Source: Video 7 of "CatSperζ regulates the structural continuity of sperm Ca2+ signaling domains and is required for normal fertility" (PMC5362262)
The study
The authors delete the mouse gene CatSperz and test what the subunit does in the CatSper channel, in flagellar movement and in male fertility. CatSper lets calcium into the sperm tail.

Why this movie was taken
It is part of tests of how external calcium relates to sperm movement. All sperm are epididymal CatSperz-/- mouse sperm, incubated 90 min under capacitating conditions in HTF medium, then tethered to a fibronectin-coated glass-bottom dish and filmed within the next 5 min at 37°C. Three panels side by side: left (A), 2 mM calcium, the standard level; middle and right (B), 4 mM calcium, labelled by the authors "majority" and "minor". No wild-type or heterozygous sperm are shown. The images are greyscale with no fluorescent marker. The caption gives 1 s movies, video rate 100 fps, half speed; the file repeats frames (364, about 197 distinct). No clock or scale bar is visible.

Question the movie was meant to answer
Does the way the flagella of CatSperz-/- sperm bend and beat differ between 2 and 4 mM external calcium?

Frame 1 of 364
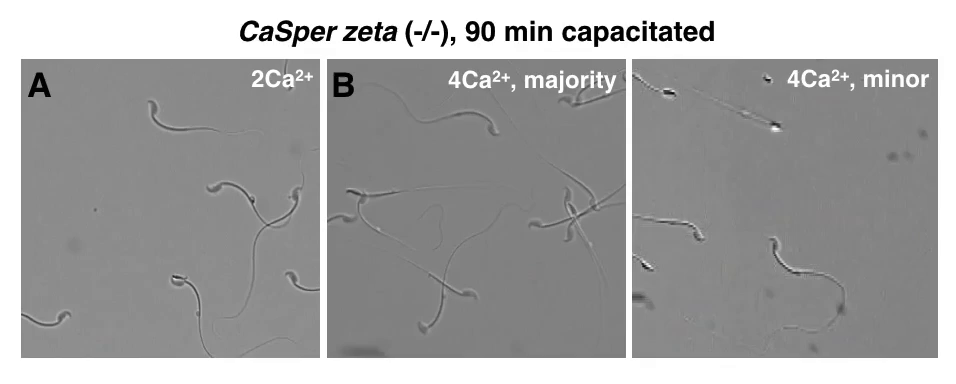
These are mouse sperm tethered to fibronectin, so each cell's motor can be watched almost in place. Behind the hooked head lies the mitochondria-wrapped midpiece, then the long, tapering principal piece that carries CatSper. Axonemal dyneins slide microtubule doublets to bend the tail. In normal sperm, capacitation raises cAMP and internal pH; the alkalinization helps open CatSper, and the calcium that enters drives hyperactivation, with deep, asymmetric bends. Losing the pore-forming CatSper subunits abolishes this current and hyperactivation.

These cells lack only the ζ subunit. If some calcium entry remains, doubling external calcium should increase it, and the test is whether that changes the beat. With no wild-type sperm here, the comparison is only between calcium levels within the mutant.

The cells look intact, and their flagella are held in curves. At 2 mM, several sperm have a smooth, single arc just behind the head. Most 4 mM "majority" cells look broadly similar, with gentle arcs or nearly straight tails. One "minor" sperm has successive opposite bends along its tail, while another there is nearly straight, with its head apparently turned edge-on. Small swellings on some tails are probably retained cytoplasmic droplets. One instant cannot separate a fixed curve from a passing wave, so neither beating nor a calcium effect is established yet.

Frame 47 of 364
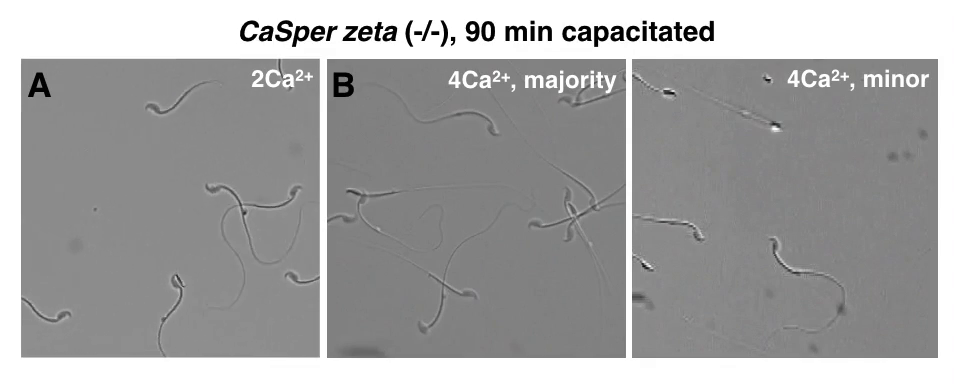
Dynein-driven beating is now evident in the 2 mM calcium sperm, so the curves there were largely phases of a moving wave. After a held start lasting about thirty frames, their principal pieces sweep sideways and form successive opposite bends, showing that losing CatSperζ does not stop the axoneme. The central sperm already rocks its midpiece back and forth about its head two to three times, roughly one beat every six frames.

Nearer the head, the arc changes depth but keeps its direction through these beats, while the lowest sperm pivots its head and midpiece together by about 45°. Because several strokes are covered, the one-sided arc is not just a single phase caught by chance. A proximal tail that bends less freely than the principal piece could explain it, as could dynein sliding that stays biased to one side.

At 4 mM, both the "majority" and the "minor" sperm keep exactly the same postures, down to the thin distal tails. Those panels have shown a single held image so far, so their stillness says nothing about calcium restraining dynein, and no comparison with 2 mM is possible yet.

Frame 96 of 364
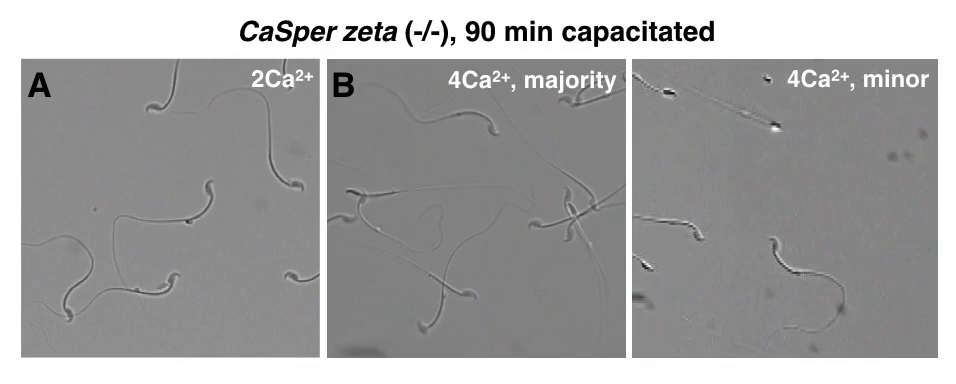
The 2 mM calcium sperm convert axonemal bending into rotation about their tethers. Each beat rocks the midpiece forward and partly back: the central cell does this about eight times and ends up turned by roughly a quarter turn, its tail passing from one side of the head to the other. Its arc behind the head deepens and shallows but never reverses, while beyond the droplet the principal piece forms tight, opposing bends that move toward the tip. So dynein activity still alternates and propagates distally, and the proximal tail moves largely as a curved unit.

Each of the five sperm that can be followed turns toward the side to which its own midpiece arc bends; four go one way and one the other, perhaps because that one lies on its other face. This strengthens the idea that the proximal bias steers the cell, probably from persistently one-sided sliding or greater stiffness, although how far it turns also depends on how loose the tether is.

All 2 mM cells then stop together near the end of the interval, which is a hold in playback. Both 4 mM panels are still held images, so nothing can be said about them yet.

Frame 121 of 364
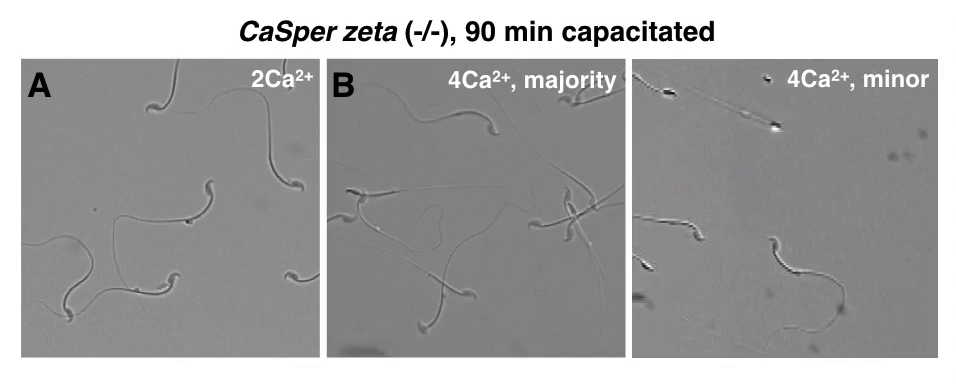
No flagellum visibly advances its bend in this interval, so it adds nothing about dynein activity or calcium control. In the 2 mM calcium sperm, the rotation and principal-piece waves stay stopped in every cell at once. Each tail is caught at a different phase, and even the thin distal ends keep their shape. A shared loss of ATP or a sudden calcium block is very unlikely to arrest separate cells so synchronously and completely, so this is held footage rather than paralysis.

The 4 mM sperm, both "majority" and "minor", also keep their postures, with no change beyond flicker. They have not yet been shown moving at all, so their stillness cannot be read as calcium suppressing the beat. The earlier movement at 2 mM still shows that those axonemes work without CatSperζ.

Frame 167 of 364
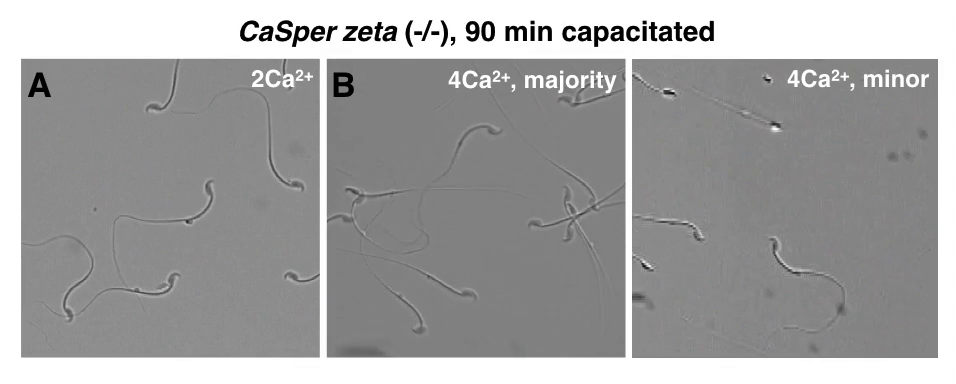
The 4 mM calcium "majority" sperm now beat vigorously, so their earlier stillness was a hold in playback, not calcium suppressing dynein. The 2 mM and "minor" panels are held here, which makes any comparison with 2 mM one across time.

In the leftmost group, one sperm swings its midpiece up toward its neighbour and back down about four times, its head pivoting nearly in place, then keeps the midpiece low while its principal piece carries deep curves. Its midpiece arc shallows and deepens but stays bent the same way throughout. The lowest sperm turns its tail by about 65° from one side of its head to the other, with a shallow arc that also keeps its direction. The upper sperm holds an arc of nearly constant depth behind its head and rocks and turns as a unit by about 55°, while a reverse bend forms farther down the tail. Both of these cells turn toward the side of their own arc, as the 2 mM sperm did. Other cells hardly move their midpieces.

Proximal motion without proximal reversal is therefore the common pattern here too. More calcium entry has not visibly released the midpiece in these cells, though their movement also depends on how each is tethered.

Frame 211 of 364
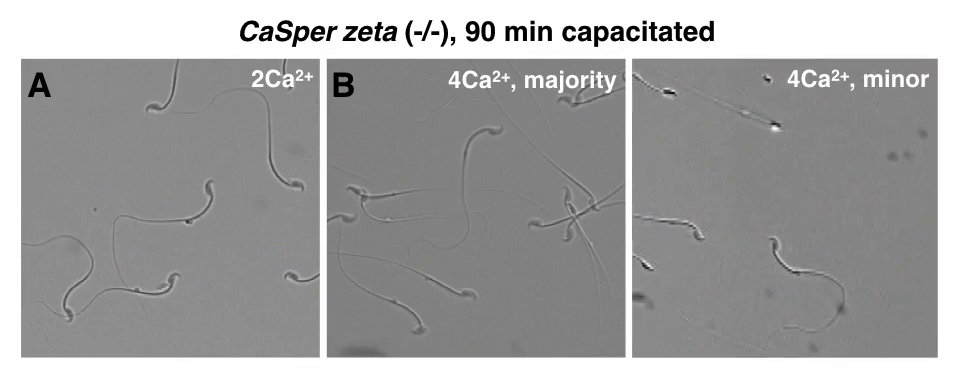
The 4 mM calcium "majority" sperm complete a short further stretch of beating, about two beats, then hold every posture at once for the remaining two-thirds of the interval, so this is again a pause in playback rather than arrest of their dynein. The 2 mM and "minor" panels stay held throughout, giving no new comparison.

Before the pause, the leftmost sperm again raises its midpiece almost alongside its neighbour, dips, raises it once more and starts back down, its head pivoting almost in place. The repetition strengthens the reading of a reciprocating beat over a single drift about the tether, and the midpiece arc still bends to the same side at both ends of the swing. The upper sperm keeps its arc at about the same depth and turns with it by roughly another 25°, carrying its principal piece around to trail straight away while the far end curls. This probably reflects a one-sided bias in sliding, with distal waves still running. The lower left sperm shifts mostly its distal tail, and the crossed cells barely move their midpieces.

How far the proximal tail swings therefore differs between cells sharing the same genotype and calcium, but none of those followed here reverses its midpiece bend, so a uniform calcium rescue is not shown.

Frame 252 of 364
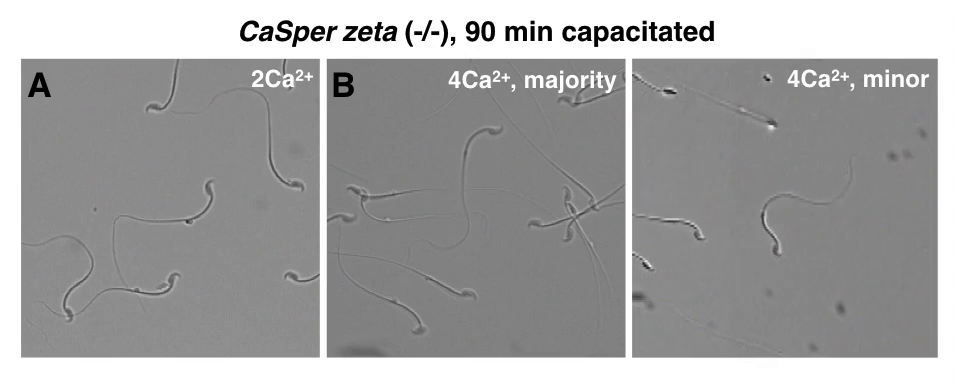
The principal "minor" sperm at 4 mM calcium beats with a midpiece that bends both ways, so its proximal axoneme can alternate without CatSperζ. Its panel was held until now. Its arc behind the head curves one way, straightens and curves the other way on every beat, five to six times in this interval and to a similar depth on each side. Each bend starts in the midpiece, moves into the principal piece and on toward the tip while the opposite bend forms behind it, so several bends of alternating direction can lie along one tail.

This is what dynein sliding would produce by switching between the two sides of the axoneme once per stroke. The head rocks and the whole cell turns by more than a quarter turn about its attachment, but because midpiece curvature itself changes sign, tether rotation alone cannot explain the stroke. Turning by itself therefore does not require a fixed proximal arc.

Extra calcium through any remaining channels might permit this, since the 2 mM and 4 mM "majority" cells that could be followed kept their arc direction; a naturally more mobile or differently attached cell is the alternative. The neighbouring sperm barely bends its midpiece although this panel is running, so the response is not uniform. The other two panels are held.

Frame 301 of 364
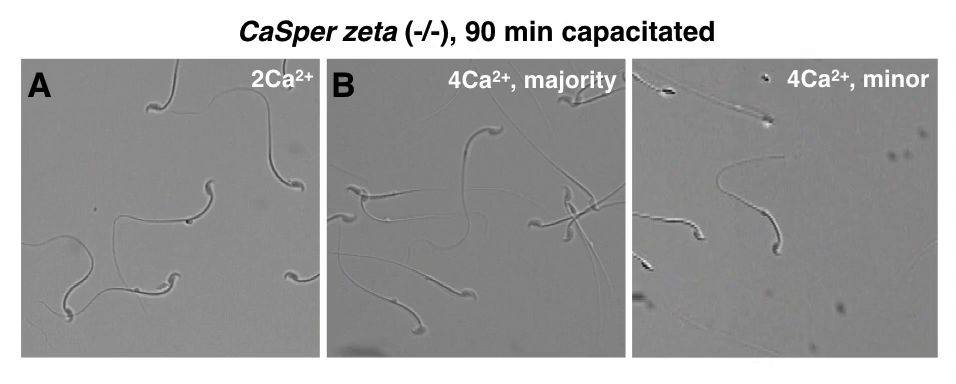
The principal "minor" sperm at 4 mM calcium keeps alternating for two to three more beats before its panel pauses. On each stroke the curve in its midpiece moves into the principal piece and toward the tip, while the midpiece straightens and then arcs the other way, to about the same depth on both sides. Over its whole run this cell makes about eight such beats, one every seven to eight frames, whereas the central 2 mM sperm rocked about once every six. The minor cell's beat is thus somewhat slower as well as reversing, but this compares single cells.

The head rocks and the cell continues to turn around its attachment, but a bend that travels along the tail needs active dynein sliding, with activity probably switching between opposite sides of the axoneme. Such a beat without CatSperζ fits enough calcium entering through residual channels; in other work, sperm lacking the EFCAB9-CATSPERζ unit still assemble CatSper, but in short, broken rows (PMC9205950). Calcium was not measured, and this could be a naturally more mobile cell. Its neighbour's midpiece still hardly bends.

For the rest of the interval, more than half of it, every sperm holds one posture in paused playback; the other panels stay held throughout.

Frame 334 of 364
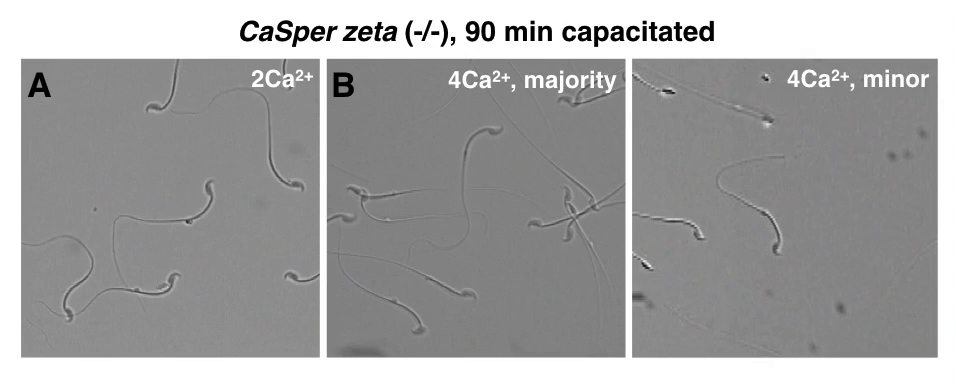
No sperm advances its beat in this interval: the principal "minor" cell keeps its midpiece arc and the opposite bend in its principal piece, and even the thin distal tails in all three groups keep their shape. Such complete, shared stillness again fits held playback, so it does not show dynein stopping or calcium arresting the tail.

The evidence therefore rests on the earlier running stretches. Without CatSperζ, the axoneme still bends at both calcium levels. At 2 mM, the proximal arc kept its direction while waves ran in the principal piece; at 4 mM, most "majority" cells whose midpieces could be followed were similarly one-sided or barely bent there, whereas one "minor" cell alternated its midpiece bends. More calcium entering through residual channels could free the proximal beat in a few cells, but that remains a guess: calcium was not measured, and the "minor" cells were picked out by the authors.

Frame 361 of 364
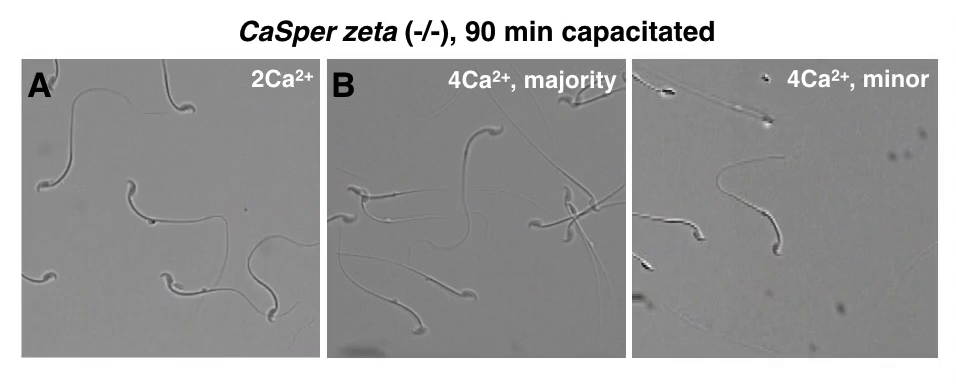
No flagellum advances its beat in this interval, so dynein, calcium entry and CatSperζ loss are not tested further. The 2 mM calcium sperm seem to have swung to the opposite side, but every head, tail and even the speck of debris among them has changed to its mirror image while tail shapes and spacing stay the same. Tethered cells cannot do this together, so the panel has been flipped, and no midpiece has reversed its bend. The 4 mM "majority" and "minor" sperm keep their postures, again consistent with held playback.

A flip also reverses apparent clockwise or anticlockwise turning, so the shared turning direction I described at 2 mM should not be taken as the cells' true handedness. Bend direction relative to the head's hook survives a flip and is the safer measure. The contrast between a mostly one-sided proximal arc at 2 mM and the alternating midpiece of one "minor" cell still rests on the earlier beating.

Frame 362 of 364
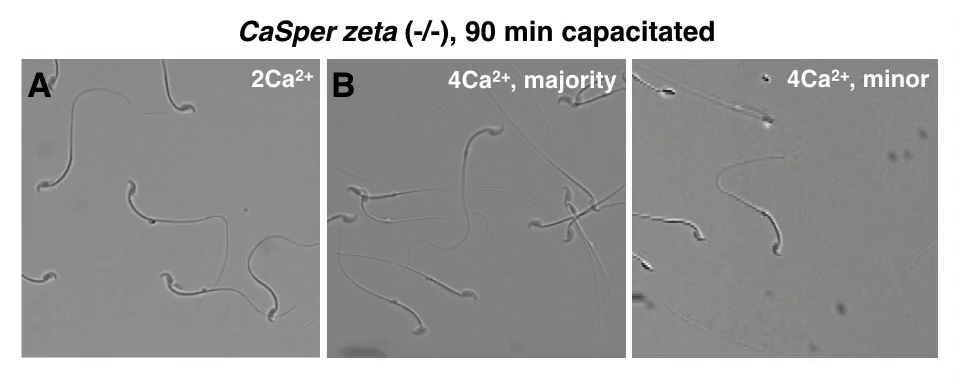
No sperm bends further in this single-frame step. The principal "minor" cell keeps its midpiece arc and the opposite curve in its principal piece, and the 2 mM and 4 mM "majority" tails keep their shapes too. One frame covers only a small part of a beat, and the playback was already held, so this stillness says nothing about dynein stopping or calcium acting on the tail.

What stands comes from the running stretches: the axoneme beats without CatSperζ at both calcium levels, and its proximal arc is mostly one-sided, but one 4 mM "minor" cell alternates its midpiece bends. Extra calcium entry through residual channels could explain that cell, though this is a guess. Variation between cells or in tethering remains possible, because calcium was not measured and the same cell was not followed at both levels.

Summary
Dynein sliding bends the sperm tail, and calcium entering through CatSper in the principal piece normally helps produce the deep, asymmetric bends of hyperactivation. All these sperm lack CatSperζ, yet their axonemes beat at both calcium levels. The panels run one after another for 60 frames each and are held otherwise, each run probably covering about 1 s of real time.

At 2 mM (frames 31-90), sperm rock and turn about their tethers, the central one beating about ten times. The arc behind the head changes depth but keeps its direction in the five cells that can be followed, while the principal piece forms opposing bends. In the 4 mM "majority" (frames 121-180), one sperm swings its midpiece up and down repeatedly, and another carries a one-sided arc of steady depth through about 80° of turning; neither reverses its arc, and others barely bend there. In the 4 mM "minor" panel (frames 211-270), the main sperm alternates its midpiece bends about eight times and sends each one from base to tip. All other stillness is held playback, and the late mirror-image change at 2 mM is a panel flip.

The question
Partly. Most 4 mM "majority" sperm resemble those at 2 mM: the proximal tail is one-sided or barely bends while more distal parts move (frames 31-90 against 121-180). One "minor" sperm differs, its midpiece reversing on every beat, to a similar depth each way, with bends travelling distally (frames 211-270). Midpiece reversal is also seen in heterozygous sperm tethered at 2 mM calcium in another movie of this study, so the minor cell is closer to that pattern. Doubling calcium does not visibly change the beat of most mutant sperm, but may free it in a few, probably by increasing entry through residual channels, which persist as fragmented rows when the EFCAB9-CATSPERζ unit is lost (PMC9205950). That cause is not shown: calcium was not measured, no cell was followed at both levels, the "minor" cells were selected, few cells are seen, and this movie has no wild-type sperm.

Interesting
1. Proximal and distal tail behave differently at 2 mM: the midpiece keeps its arc while the principal piece forms opposing bends, and each cell followed turns toward the side of its own arc. This could mean persistent one-sided sliding or a stiffer midpiece. I am confident of the pattern, not the cause. Tracing curvature relative to the head's hook, then reactivating demembranated sperm at set calcium and ATP, would separate these.

2. Midpiece mobility varies among 4 mM cells in the same dish, and even the "minor" sperm's neighbour hardly bends. Residual channel number, capacitation state or attachment could differ. I am confident of the variation, much less of its source. Imaging calcium and beating in the same cell while changing external calcium, then labelling CatSper, would test this.

3. Several tails carry a swelling, probably a retained cytoplasmic droplet, at the end of the midpiece, beyond which tight bends form at 2 mM. Droplets might alter local mechanics, or simply mark the midpiece-principal piece junction. Confidence is low. Comparing curvature in mutant and wild-type sperm with and without droplets would help.

